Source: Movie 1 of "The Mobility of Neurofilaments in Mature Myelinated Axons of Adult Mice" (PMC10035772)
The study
The authors photoactivate tagged neurofilaments in short segments of large myelinated axons in tibial nerves excised from adult mice, and follow the fluorescence to test whether axonal neurofilaments form a persistently stationary network.

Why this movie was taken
It is the representative pulse-escape experiment, without metabolic inhibitors. The nerve, from an adult male hThy1-paGFP-NFM mouse (25 to 40 weeks), is kept at 37°C in oxygenated saline. Neurons express low levels of neurofilament protein M fused to photoactivatable GFP, which is weakly fluorescent until activated by 405 nm light; single filaments are not resolved. One greyscale spinning disk confocal panel (488 nm excitation) shows six myelinated axons, four fully in the focal plane, spaced apart by their myelin sheaths. A rectangle drawn across the axons was activated, marking 5 µm of each. The 13 frames are unevenly spaced: just before activation, just after, then 1, 2.5, 5, 10, 15, 30, 60, 90, 120, 150 and 180 min after. No clock or scale bar is printed. Fluorescence can also change through dark-state recovery in the first minute and through photobleaching.

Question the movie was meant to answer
What happens over 3 h to the fluorescence in the activated segments: does its intensity, extent or edge sharpness change, and if so when and in which direction?

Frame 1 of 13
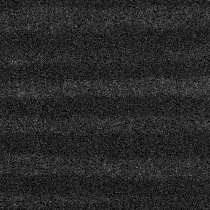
These large motor and sensory axons of the tibial nerve are packed with neurofilaments, long polymers of the NFL, NFM and NFH proteins plus a fourth subunit (peripherin or internexin) that run along the axon, fill most of its cross-section and set its calibre, and so its conduction speed. Work in cultured neurons shows that single filaments ride microtubule motors, kinesin outward and dynein back toward the cell body, in short fast runs broken by long pauses, which averages to slow transport. Whether most filaments in a mature myelinated axon still do this, or have settled into a fixed network, is the question here. Tagged NFM built into the filaments will be activated in a 5 µm stretch: mobile filaments should carry fluorescence out of it into the flanking axon, whereas a stationary network should hold it in place.

Before activation, the axons are only slightly brighter than the gaps between them, where the myelin sheaths exclude neurofilaments. This dim axoplasmic signal is probably unactivated paGFP plus some autofluorescence. It runs along each axon with no distinct segment standing out, so no filament population is marked yet. The frame gives the baseline for later gain or loss, but says nothing about movement, because marked and unmarked filaments cannot yet be told apart.

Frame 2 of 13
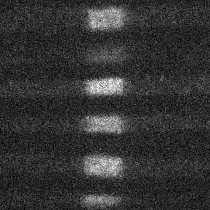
The 405 nm pulse has switched on the paGFP-NFM within one short stretch of every axon, so the neurofilaments lying there are now marked. This is a change in the chromophore, in which light drives the neutral form to the bright anionic form. It is not an arrival of protein, and it is effectively irreversible, so the fluorescence now travels with the tagged subunits.

All six axons light up in register, and the signal fills each axon's width fairly evenly, as expected if neurofilaments occupy most of the axoplasm. The myelin gaps stay dark and the flanking axon stays near baseline. The weaker signal in two axons probably reflects their lying partly out of focus, though tag expression may differ too.

The ends are fairly crisp, with a slight halo probably caused by scattered activating light. Because neurofilaments can be several micrometres long, many probably cross these borders and are only partly marked. This is the starting distribution; it does not yet show movement.

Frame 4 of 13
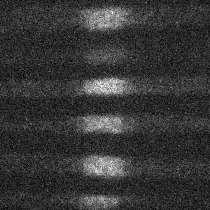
Within 2.5 minutes, some marked neurofilaments have probably begun to slide out of the activated segments in both directions. First, at 1 min, every segment brightens, by roughly 10% in the four well-focused axons. A rise in all axons at once fits recovery of paGFP from its dark state, known to follow activation (PMC9410771), rather than arrival of filaments. By 2.5 min these cores have fallen to a little over 90% of their starting brightness, while the crisp ends have softened into faint shoulders reaching 1 to 2 µm into the flanking axon on either side. Most of the fluorescence still lies where it was activated, as expected if many filaments are paused at any one time.

Spread on both sides argues against the nerve simply shifting, and the borders with the myelin stay fairly sharp, so focus loss is unlikely to explain it. Bleaching could contribute to the dimming but cannot carry signal outward. Dark-state recovery also brightened the activated halo, so part of the shoulder at 1 min is not movement, but it cannot explain shoulders that keep growing while the cores dim. Freely diffusing subunits would probably have dispersed much farther by now, so short filament movements fit better, perhaps by motors on microtubules, though neither is resolved here.

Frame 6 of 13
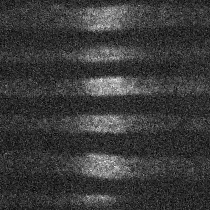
By 10 minutes, more marked neurofilaments have probably left the activated segments, and some have gone farther. In the four well-focused axons the centres have dimmed to a little under 80% of their starting brightness, and the faint shoulders have lengthened into tails reaching about 4 µm into the flanking axon, on both sides but unevenly. In the third and fifth axons the tail is much stronger on the same side, reaching 5 µm or more in the third. The total signal along each of these axons hardly changes between 1 and 10 min while the centres dim, so the loss is mostly fluorescence moved into the flanks rather than bleached.

Each segment still has a bright core in its original place, so the filaments are dispersing rather than travelling as a block. That fits an unsynchronised population, most of it paused at any moment. Motor runs reported in cultured neurons could cover this distance in seconds, so long pauses probably set the pace, though this movie cannot show them.

The second axon has brightened while the bottom one has shrunk and faded. Transport cannot brighten a whole segment, so these two probably shifted relative to the focal plane and are poor guides to filament loss.

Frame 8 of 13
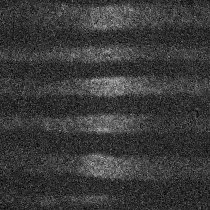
By 30 minutes, marked neurofilaments have probably dispersed further in both directions, thinning out where they were activated. In the four well-focused axons the cores fall steadily, to about two thirds of their starting brightness at 15 minutes and half at 30, and grade into tails reaching roughly 4 to 5 µm or more into the flanking axon. The third axon's tail now shows on both sides, though it is still stronger on the side where it began. A persistently stationary network should have kept its edges sharp, and bleaching alone would have dimmed it without widening it. In the companion nerve with glycolysis blocked, the in-focus segments kept their edges over the same 30 minutes, and two of three stayed near their starting brightness.

The summed signal along these axons now drops too, by about a fifth since 15 minutes, so bleaching, defocus or filaments leaving the field probably add to the dimming. A core still sits in the original place in most axons, so many marked filaments have paused there or made little net progress. Reversals and long pauses, known from cultured neurons, could explain this slow spread.

The fourth axon's tail is patchy, perhaps from filaments clustering or from uneven focus. The second and bottom axons have changed along their flanks too, so focus probably still affects their signal.

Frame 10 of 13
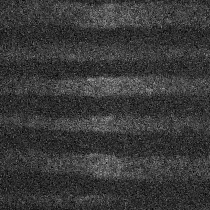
By 90 minutes, marked neurofilaments have probably kept leaving the activated segments and mixing with unmarked ones in the flanking axon. The well-focused axons change only modestly by 60 minutes, to about 40% of their starting core brightness, and more clearly by 90, to about 30%. In the third axon, the bright core has flattened into a broad band, grading outward several micrometres on both sides. In the fourth, only a small core remains, and the flank that was darker at 30 minutes now carries signal. Dimming with a shallower slope on both sides again fits dispersal, though bleaching or a focus change may add to the dimming.

The first and fifth axons keep more distinct cores, but these cores have faded as much as the third's and fourth's. They stand out because one flank carries little signal, so longer pausing is not needed to explain them. The tails lean to the same side in the first, third and fifth axons, and slightly in the fourth. Known slow transport has a net outward bias, about 60% outward in tibial nerve (PMC9410771), but which end faces the cell body is not marked, and a tilt of the nerve could also cause the lean.

The second axon's segment has spread into a low, wide hump by 60 minutes and is nearly level by 90, with signal still present along its flanks. That flattening fits dispersal better than focus loss alone, although its depth has varied.

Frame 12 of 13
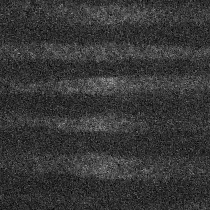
Marked neurofilaments have probably continued to disperse through these two and a half hours, though the last half hour is harder to read. By 120 minutes the well-focused axons have cores at only about a fifth of their starting brightness: the first, fourth and fifth have gentler slopes, and the third is a low, broad band with signal far along both flanks.

By 150 minutes the nerve has probably shifted in depth: the second axon reappears along its length, the bottom one nearly vanishes, and the fourth loses signal on one flank. The third axon's more compact core is therefore weak evidence that filaments stopped or regathered.

The second axon is informative: it is visible again along its whole length, yet has almost no distinct activated segment. This continues the flattening seen at 60 and 90 minutes and suggests that its marked filaments have spread widely, though unactivated background contributes to this even signal.

Faint central cores in the first, third, fourth and fifth axons suggest that some filaments remain or have returned, as expected with long pauses and reversals.

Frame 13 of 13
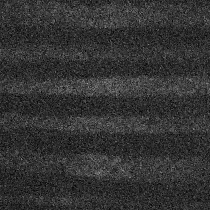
By three hours, marked neurofilaments have probably mixed so widely with unmarked ones that most axons barely retain the activated segment; the well-focused cores are down to about 12 to 17% of their starting brightness. The third axon is now a long, low band only slightly brighter at its centre, and the fourth is nearly even, with signal restored along the flank that was dark at 150 minutes. The third axon's compact core at 150 minutes did not last, so focus probably produced it. The second axon has faded along its length, while the bottom one regains a little signal beside its activated segment rather than in it, so depth is still shifting and this last step may overstate or understate real loss.

The fifth axon keeps a dim but distinct core. It is no brighter, relative to its start, than the third's or fourth's, and stands out because its flanks are dark. Long-paused or returning filaments could supply it; a small stationary fraction cannot be excluded.

Across the movie, the segments dim, widen and lose their edges in both directions, starting within minutes. Only about a third of the starting signal remains along the visible axons, so bleaching, defocus or filaments leaving the field must add to local spreading, but the spread argues against a persistently stationary network. Whether it needs metabolic energy is not tested in this nerve.

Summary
Neurofilaments fill these axons and help set their calibre. In cultured neurons, microtubule motors carry them in brief runs separated by long pauses. Here, photoactivation marked paGFP-NFM in 5 µm of six myelinated axons, with almost no contrast along them beforehand. The segments brightened by roughly 10% at 1 min, probably as paGFP left its dark state. By 2.5 min they had faint shoulders on both sides, and by 10 min these were tails of about 4 µm beside cores at a little under 80% of their starting brightness. Total signal hardly changed between 1 and 10 min, so fluorescence was moved rather than lost. In the four well-focused axons the cores then fell to about half at 30 min, 30% at 90 min and 12 to 17% at 180 min. By 90 min the third axon's core had become a broad band, and by 180 min the third and fourth axons were nearly even. This fits marked filaments leaving both ways, unsynchronised, and mixing with unmarked ones. Motors and pauses are inferred, since single filaments are not resolved. Depth shifts make brightness in the second and bottom axons unreliable, and affected others around 150 min.

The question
After the brief rise at 1 min, the fluorescence in the activated segments falls, spreads in both directions along the axon and loses its edges. Softening is visible by 2.5 min (frame 4), dimming with long tails by 10 to 30 min (frames 6 and 8), and flattening by 90 to 180 min (frames 10 and 13). From about 10 to 120 min the tails lean mostly to one side, most clearly in the third and fifth axons, but the nerve's polarity is not marked. The movie answers direction and timing clearly in the well-focused axons. It answers only partly how many filaments left: signal summed along the visible axons also falls after 15 min, to about a third by 180 min, and bleaching, defocus and exit from the field cannot be separated. The widening argues against a persistently stationary network, though a small stationary fraction remains possible. This movie does not test the need for energy; in the companion glycolysis-blocked nerve the in-focus segments kept their edges for 30 min, which supports active transport.

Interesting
1. The axons lose their cores at nearly the same pace (27 to 33% left at 90 min), yet differ in where the signal goes: the third becomes a broad band while the fifth keeps a distinct core between dim flanks. Filaments that leave the fifth might run farther before pausing. I am moderately sure of the difference, less of its cause, as focus along the axon contributes. Z-stacks with bleach correction and a wider field would test it.

2. The tails of the first, third and fifth axons lean to the same side for much of the movie. This could be net outward transport, about 60% outward in tibial nerves of younger mice (PMC9410771). My confidence is low, since tilt or uneven focus could produce it, and the fourth axon leaned the other way at 30 min. Marking which end faces the cell body, with a constant axoplasmic marker, would test it.

3. The second axon's segment flattens by 60 to 90 min and is almost absent at 150 min although the axon is visible along its length. Its filaments may have spread unusually far. My confidence is low to moderate, because different depths were probably imaged. Volume imaging would tell.

